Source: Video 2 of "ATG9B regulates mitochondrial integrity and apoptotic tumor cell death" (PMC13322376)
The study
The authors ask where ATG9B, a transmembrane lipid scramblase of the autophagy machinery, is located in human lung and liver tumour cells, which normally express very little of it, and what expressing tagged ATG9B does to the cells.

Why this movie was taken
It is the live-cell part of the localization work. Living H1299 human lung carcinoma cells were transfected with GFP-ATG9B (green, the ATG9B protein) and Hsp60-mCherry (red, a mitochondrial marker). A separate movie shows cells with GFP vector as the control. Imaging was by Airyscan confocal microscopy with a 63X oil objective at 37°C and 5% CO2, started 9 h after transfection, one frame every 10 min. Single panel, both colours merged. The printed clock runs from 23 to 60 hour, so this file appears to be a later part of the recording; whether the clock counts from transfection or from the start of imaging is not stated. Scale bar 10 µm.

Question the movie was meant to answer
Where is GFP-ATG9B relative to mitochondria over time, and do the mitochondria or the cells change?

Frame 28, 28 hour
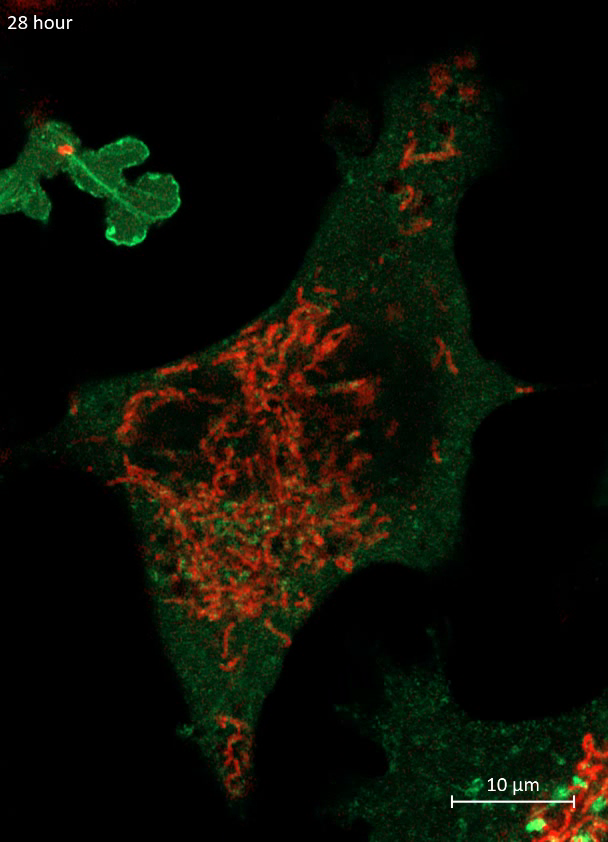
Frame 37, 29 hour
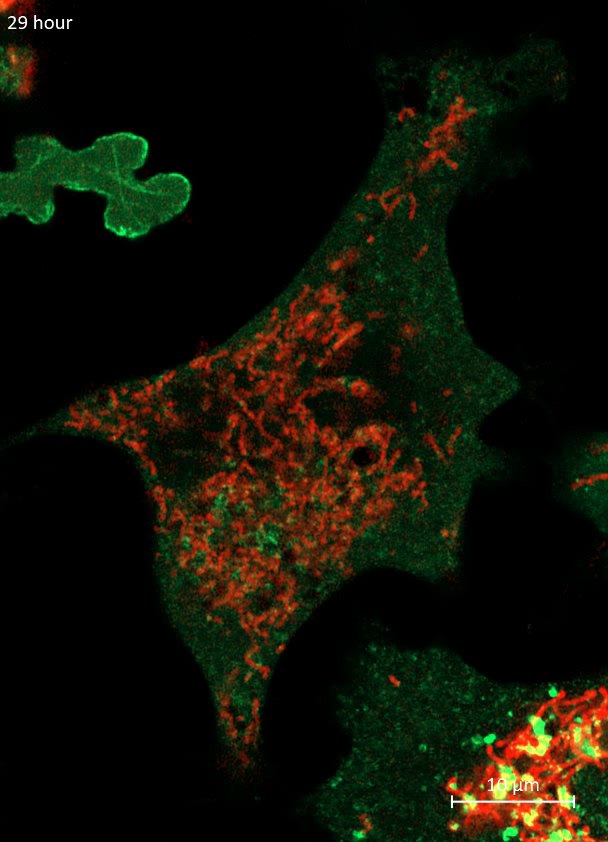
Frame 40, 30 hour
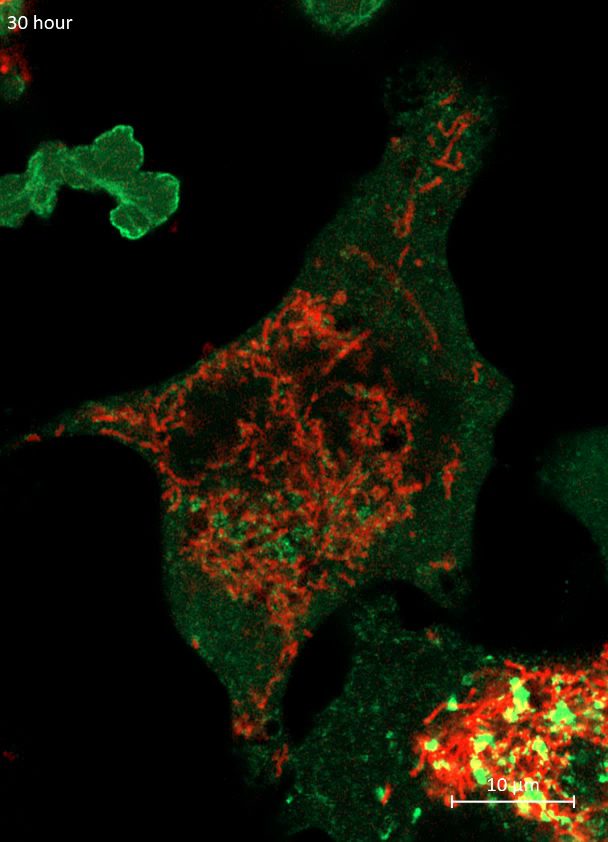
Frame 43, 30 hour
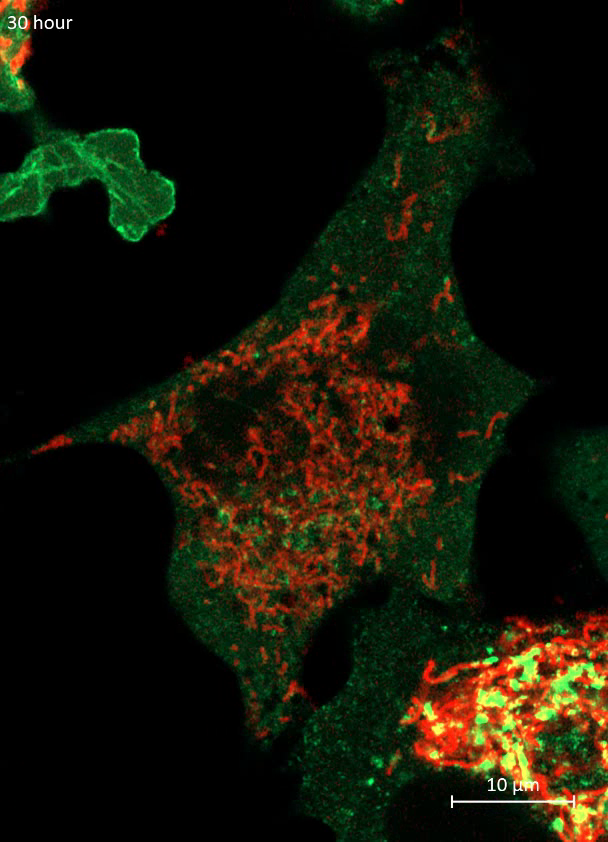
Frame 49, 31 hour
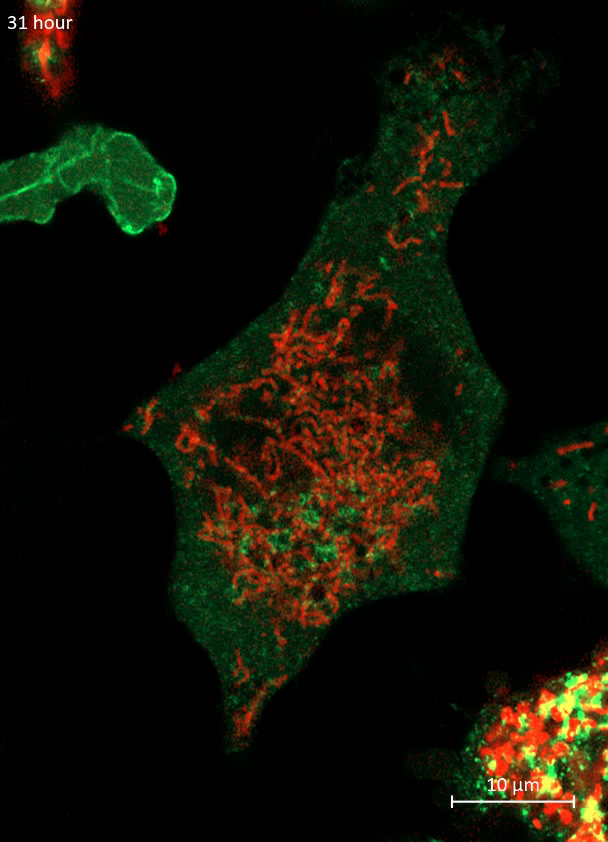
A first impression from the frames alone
Mitochondria over the nucleus carry ATG9B long before the rest. Frames: a few isolated rods over a nuclear area carry ATG9B along their length at 25-28 h. A tubule over the upper nuclear area does so at about 40-45 h, and a tubule bordering the lower one at 49-52 h, while most mitochondria elsewhere in the cell are ATG9B-poor. Inference: nucleus-facing mitochondria could be a distinct subset with more contact with the nuclear envelope or perinuclear ER, and so the first place ATG9B gathers. The dark nuclear background also makes weak label easier to see, so this could be a detection bias.

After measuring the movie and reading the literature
Nucleus-facing mitochondria show no head start in ATG9B
In the one cell that could be measured, ATG9B-bright rods do lie over the dark nuclear areas, but mitochondria over the nucleus carried less of the protein than those elsewhere in 40 of 41 frames, so the rods most likely stand out because the nucleus behind them is dark.

The tests that would settle this, an envelope marker and a z-stack, do not exist for this movie, and no population test was possible after about frame 128, when nuclear outlines fade. Everything below concerns one cell.

The rods the first reader saw are there. In green alone, thin bright lines cross or border the dark nuclear areas at about 24-28 h, over the upper area at about 41-47 h and beside the lower one at about 47-50 h. Most cores are brighter than median cytoplasm, and red-to-green leakage is too small to make them.

What fails is the comparison. Mitochondria over the nucleus carry less green than those at the periphery, in the dense mass or at the nuclear edge, each in 40 of 41 frames. A wider nuclear outline that takes in the clefts gives the same answer in 14 of 14 frames: 0.92 of cytoplasm inside, 1.31 outside. Boxing random cytoplasmic mitochondria exactly as the rods were boxed shows that the early rods (mostly 1.1-1.7) are dimmer than typical (2.2), and the upper tubule at 104-128 (1.5-1.9) is ordinary (1.6). Only the lower tubule at 140-157 (2.1-2.8), and the upper one at frame 140, stand in the top quarter, by when cytoplasmic mitochondria are brightening too. The measure does register real recruitment: cytoplasmic mitochondria rise from 1.17 to 1.93.

Some results point the other way. After subtracting local background, mitochondria at the nuclear edge exceed the dense mass in 37 of 41 frames and the periphery in 41 of 41, and those over the nucleus exceed the periphery in 33 of 41. Their surroundings include a nucleus about half as bright as cytoplasm, which inflates the excess; I think that explains it but cannot separate the two. Focus may also dim mitochondria over the nucleus.

About a third of early green ridges over nuclei have no separate red ridge, falling to about a tenth later. Green away from mitochondria rises smoothly across the nuclear edge with no rim peak, which argues against an ATG9B-rich envelope. The lines resemble cytoplasm-filled nuclear folds, which are known in tumour-derived lines; that identity is inferred.

The other movies do not help: free GFP fills the control nucleus, and nuclei in S3 are poorly outlined. The paper, including Fig 5H of this very cell, describes general recruitment to mitochondria; the parts I saw mention no nuclear subset. I judge this a detection bias of low interest, with about 7% left for a real nucleus-edge lead.

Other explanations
1. Nucleus-facing mitochondria are a distinct first-recruiting subset (about 8%). For: edge excess above periphery in 41 of 41 frames; lower tubule bright at 140-157. Against: lowest absolute green over the nucleus in 40 of 41 frames; edge below dense mass in 41 of 41; early rods below the cytoplasmic control. Focus differences not excluded.
2. ATG9B on nuclear envelope or ER membrane in folds (about 5%). For: some green ridges without red, loose green-red match in frames 112-119. Against: green away from mitochondria rises smoothly across the nuclear edge, 0.50 to 0.98 C, with no rim peak (14 frames).
3. Random per-mitochondrion variation noticed against the dark area (about 6%). For: equally bright cores are common in the cytoplasm. Against: does not explain red-poor lines. It overlaps with the preferred reading.
4. Crosstalk or display colour (about 1%). Against: slope near zero on a red-bright neighbour; green ridges without red.

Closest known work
Nearest opened: PMC13322376 (source): gradual then marked ATG9B recruitment to mitochondria; no nuclear subset. PMC9243388 (opened at passages): nuclear folds and nucleoplasmic reticulum; double-membrane invaginations have a diffusion-accessible cytoplasmic core and occur in many tumour-derived lines. Same: cytoplasm-filled lines in nuclei. Differs: no ATG9B. It cites Lui et al. 2003, whose title names HeLa nuclear tubules with involvement of mitochondria (not read).
Not opened, search openings only: PMC13419819 (stress-induced perinuclear clustering and nucleus-mitochondria contact sites), PMC8548916 (yeast tether Cnm1), PMC7431832 (Atg9b decline in aged heart).
No paper on ATG9B at nucleus-facing mitochondria was found in 6 searches. What is left as new: nothing established.

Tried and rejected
First scripts gave no output, most likely a time-out from a slow median filter; rerun faster. Automatic ridge test (213 ridges, mean 0.9-0.98 C, none above the cytoplasmic 95th percentile) is not used as proof: its masks are loose and the nuclear mask wraps around the upper tubule in frames 104, 110 and 122. Hand boxes showed brighter cores, so a pure cytosol-in-a-fold account was dropped for those. Ranking those cores against single mitochondrial pixels (0.83-0.95 for the upper tubule) was unfair, and was replaced by random-box controls. Convex-outline test and envelope profile added. Nuclear mask fails after about frame 128, so no population test at 140-171. No repeated or frozen frames: smallest frame-to-frame difference 4.6 grey levels. Not possible here: envelope and ER markers, z-stack, focus matching.

